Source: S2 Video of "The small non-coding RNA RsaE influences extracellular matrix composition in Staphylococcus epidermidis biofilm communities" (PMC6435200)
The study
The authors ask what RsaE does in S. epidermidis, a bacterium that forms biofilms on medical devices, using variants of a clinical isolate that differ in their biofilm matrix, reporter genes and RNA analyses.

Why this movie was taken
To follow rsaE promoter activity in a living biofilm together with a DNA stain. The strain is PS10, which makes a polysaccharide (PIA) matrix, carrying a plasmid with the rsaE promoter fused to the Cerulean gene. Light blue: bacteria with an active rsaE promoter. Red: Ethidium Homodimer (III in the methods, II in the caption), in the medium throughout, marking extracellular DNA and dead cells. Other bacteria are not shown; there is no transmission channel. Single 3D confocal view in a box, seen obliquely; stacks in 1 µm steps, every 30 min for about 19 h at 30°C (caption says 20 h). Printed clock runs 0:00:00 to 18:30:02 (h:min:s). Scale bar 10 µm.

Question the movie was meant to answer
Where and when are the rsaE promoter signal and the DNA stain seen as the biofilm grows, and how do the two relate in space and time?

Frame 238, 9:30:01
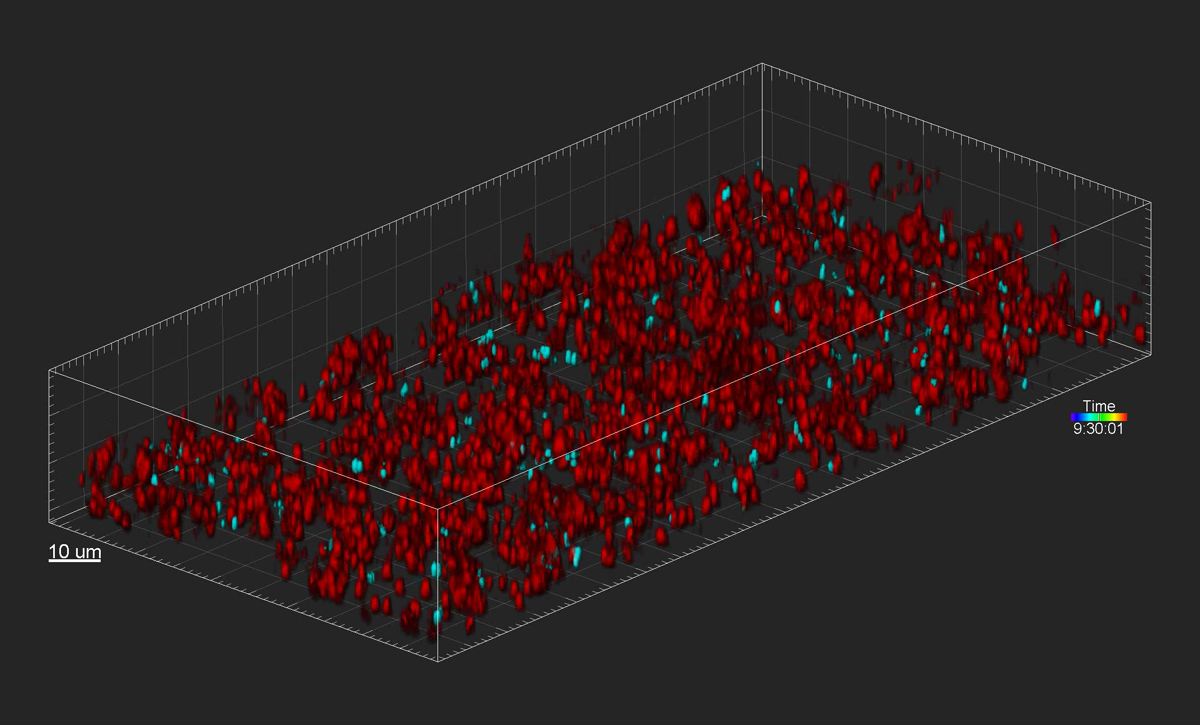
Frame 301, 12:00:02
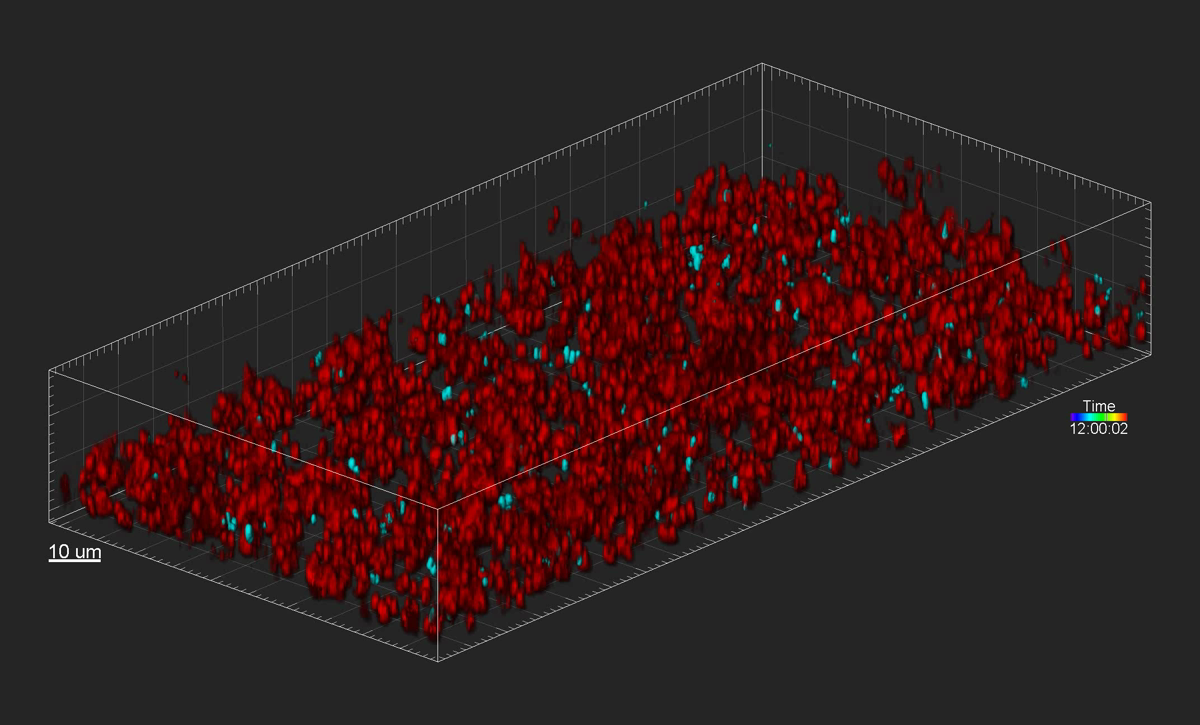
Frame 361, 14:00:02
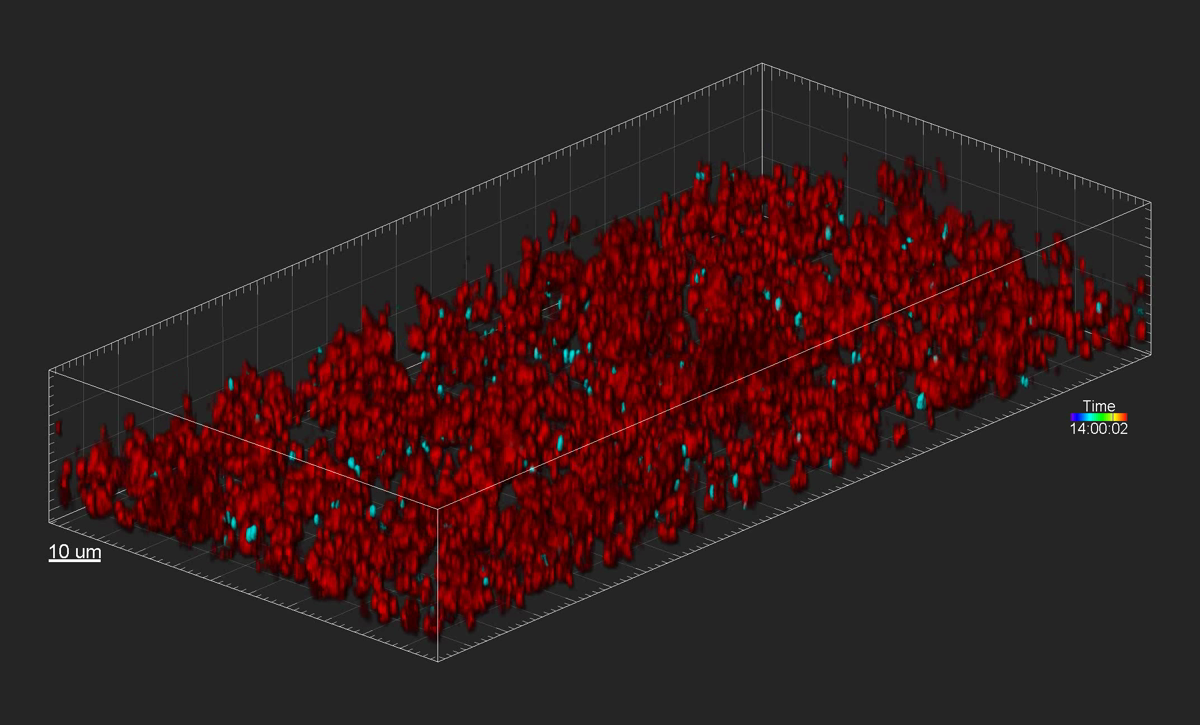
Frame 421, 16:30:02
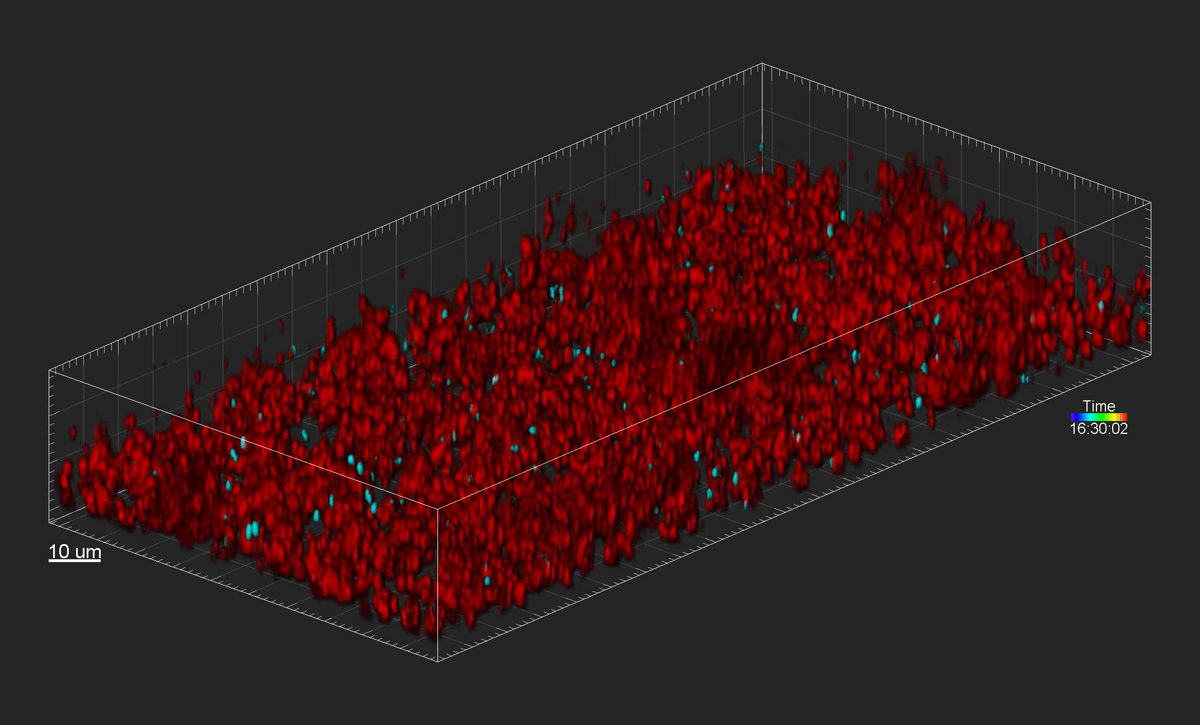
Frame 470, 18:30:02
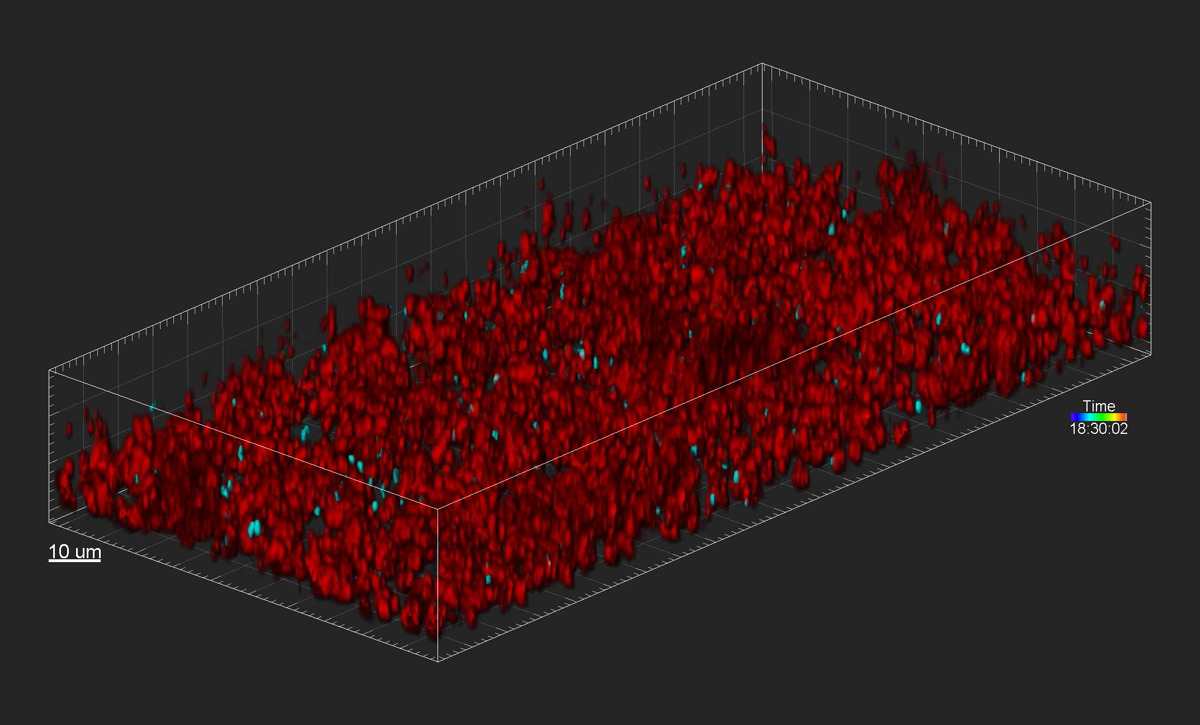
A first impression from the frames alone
Anchored promoter-active cells do not grow into positive microcolonies over many hours. Seen: the group in the lightly stained gap recurs from 9:30 to about 15:00 with only a few positive spots and no sustained net expansion. Several fixed near-side single cells also stay single or paired. The notes count about 125 positives at 7:30 and about 170 at 14:00 across both views. Established: staphylococci are non-motile and daughters usually stay adjacent, so a dividing, promoter-active, anchored cell should leave a growing positive patch. Inference: positive cells may be slow-growing or non-growing. Alternatively, they divide while daughters dilute Cerulean, switch the promoter off or lose the reporter plasmid. Each reading makes rsaE activity a single-cell state rather than a stably expanding lineage.

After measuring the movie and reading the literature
Anchored rsaE-active cells rarely build glowing patches
In one Staphylococcus epidermidis biofilm, of 81 rsaE-reporter-positive objects that stayed in place from 9.5 to 14 hours only 2 at least doubled their glowing area, but the movie cannot show whether these cells stop dividing or whether their dark neighbours divide any faster.

The division rate of silent neighbours cannot be measured in this recording, there is no second colour and no independent replicate. So whether rsaE-active cells are slow growers stays untested.

What is seen is narrower. Cells with an active rsaE reporter that hold their place rarely build glowing patches. Of 81 such objects anchored from 9.5 to 14 h, 2 at least doubled the cyan area around them; in the windows 5-9, 7-11 and 14.5-18.5 h it was 0 of 14, 4 of 43 and 1 of 29 (windows overlap). Daughters injected every 2 h would have raised the medians to 1.8-2.5 in the first three windows, against 0.84-1.05 observed. Doubling every 4 h is only partly detectable, every 8 h not at all, and the last window was not tested. In the lightly stained gap the group gains a spot or two before 11 h, as another clump appears beside it, and then stays as a pair plus about three. A near-side cell stays single to 18.5 h; the apparent near-left division is two lobes from 11 h on.

Several measurements pull the other way. The outer ring around anchors gains cyan, up to 3.3-fold from a small start at 14.5-18.5 h. Long tracks in S1 have median 1.17 and an upper decile of 2.3. A cell near the front corner, single from 1.5 to about 11 h, has a positive neighbour by 12 h. Anchoring also selects cells that are not pushed: at 5 h only 14 of 103 objects qualify.

S1 is the same recording with transmitted light; it exposes cells that red hides, but replicates nothing.

The most economical reading is a crowded biofilm in an unfed dish in which positives stand still like everything else: the red mass is about as static as the cyan at 9.5-14 h, although red area still rises 1.47-fold. Early filling is partly settling: grey area doubles in half an hour and a ready-made positive clump appears at 2 h. Dark daughters are not excluded. Plasmid loss is unlikely, with chloramphenicol in the dish and a uniformly positive control (Fig 2F).

The paper shows scattered rsaE activity (Fig 2D-E, S7 Fig) and suggests redox niches or stochastic expression, but does not follow positive cells. The nearest opened work is stochastic nuc expression in S. aureus biofilms. What is new is a small count in one field; its cause is open.

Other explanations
1) Positives specifically slow- or non-growing (about 13%). For: 14/14 anchors at 5-9 h and 39/43 at 7-11 h do not double. Against: a fixed position selects cells not pushed by division (14 of 103 objects at 5 h); 4 of 43 double; 4 h doubling is barely detectable; neighbours unseen. The red comparison (94/190 anchored red objects at least double at 5-9 h) is a detection check only: red rises 3.4x overall, so it may be filling of the surroundings. 2) They divide but daughters go dark by switching off or dilution (about 17%). For: most cells are dark, one colour only. Against: dilution should dim the mother, and several anchors keep similar area 4-9 h; rendered brightness is not quantitative. Not excluded. 3) Positive daughters leave or are hidden (about 12%). For: red hides many (at 13 h 40% of S1 cyan falls on S2 cyan, 99% the reverse); most early positives move; outer rings gain cyan; a positive appears beside the corner cell by 12 h. Against: S1 shows hidden cells at 9.5-14 h and the medians stay near 1; half-hidden 2 h doubling would be seen. 4) Plasmid loss (about 2%). Against: chloramphenicol 20 ug/ml; uniformly positive pCerulean control (Fig 2F), though a different plasmid. 5) Render artefact or repeated frames (about 1%): every time point changes; one fixed bright feature near x 1088, y 416 was left out of the a check counts.

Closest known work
Nearest opened: PMC6960292 (passages): in S. aureus biofilms under flow, nuc and other Sae-dependent reporters are on in a small stochastic subpopulation. Same: reporter-positive minority in a staphylococcal biofilm by time-lapse. Differs: other genes, species and flow; the passages read do not follow division of positives. Left as new: only the persistence and non-expansion counts for anchored rsaE-positive objects, in one field. PMC6435200 (source, opened): same movie, heterogeneous foci, no tracking. PMC4409812 (passages opened): RsaE/RoxS NO regulation and central metabolism, no single-cell data in passages read. PMC6052003 (search abstract only): sucA/sucB inactivation raises S. aureus persisters. PMC4685274 (search abstract only): persister populations in S. epidermidis biofilm. The search was ten or fewer queries of open papers, so absence is weak evidence.

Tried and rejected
S1 as a replicate: same acquisition. Grey channel as growth measure: scale jumps. Near-left 'single to pair' as a division after 11 h: two lobes already at 11 h; an earlier division is not excluded. Corner cell as alone to 14 h: withdrawn, a positive lies beside it by 12 h. Ring gain as expansion: small in 9.5-14 h after scaling to total cyan, but the 3.31x ring rise at 14.5-18.5 h (n=29, small start area, changing S1 overlay) is unexplained. Clustering as lineage: 4.4x random at 2 h, mostly 1.1-1.7x at 4-14 h, 0.73-1.53x later; early values inflated by using the final footprint. Red enlargement as a growth control: kept only as a detection check. Fixed-window tracking of the corner cell failed through a wrong centre.

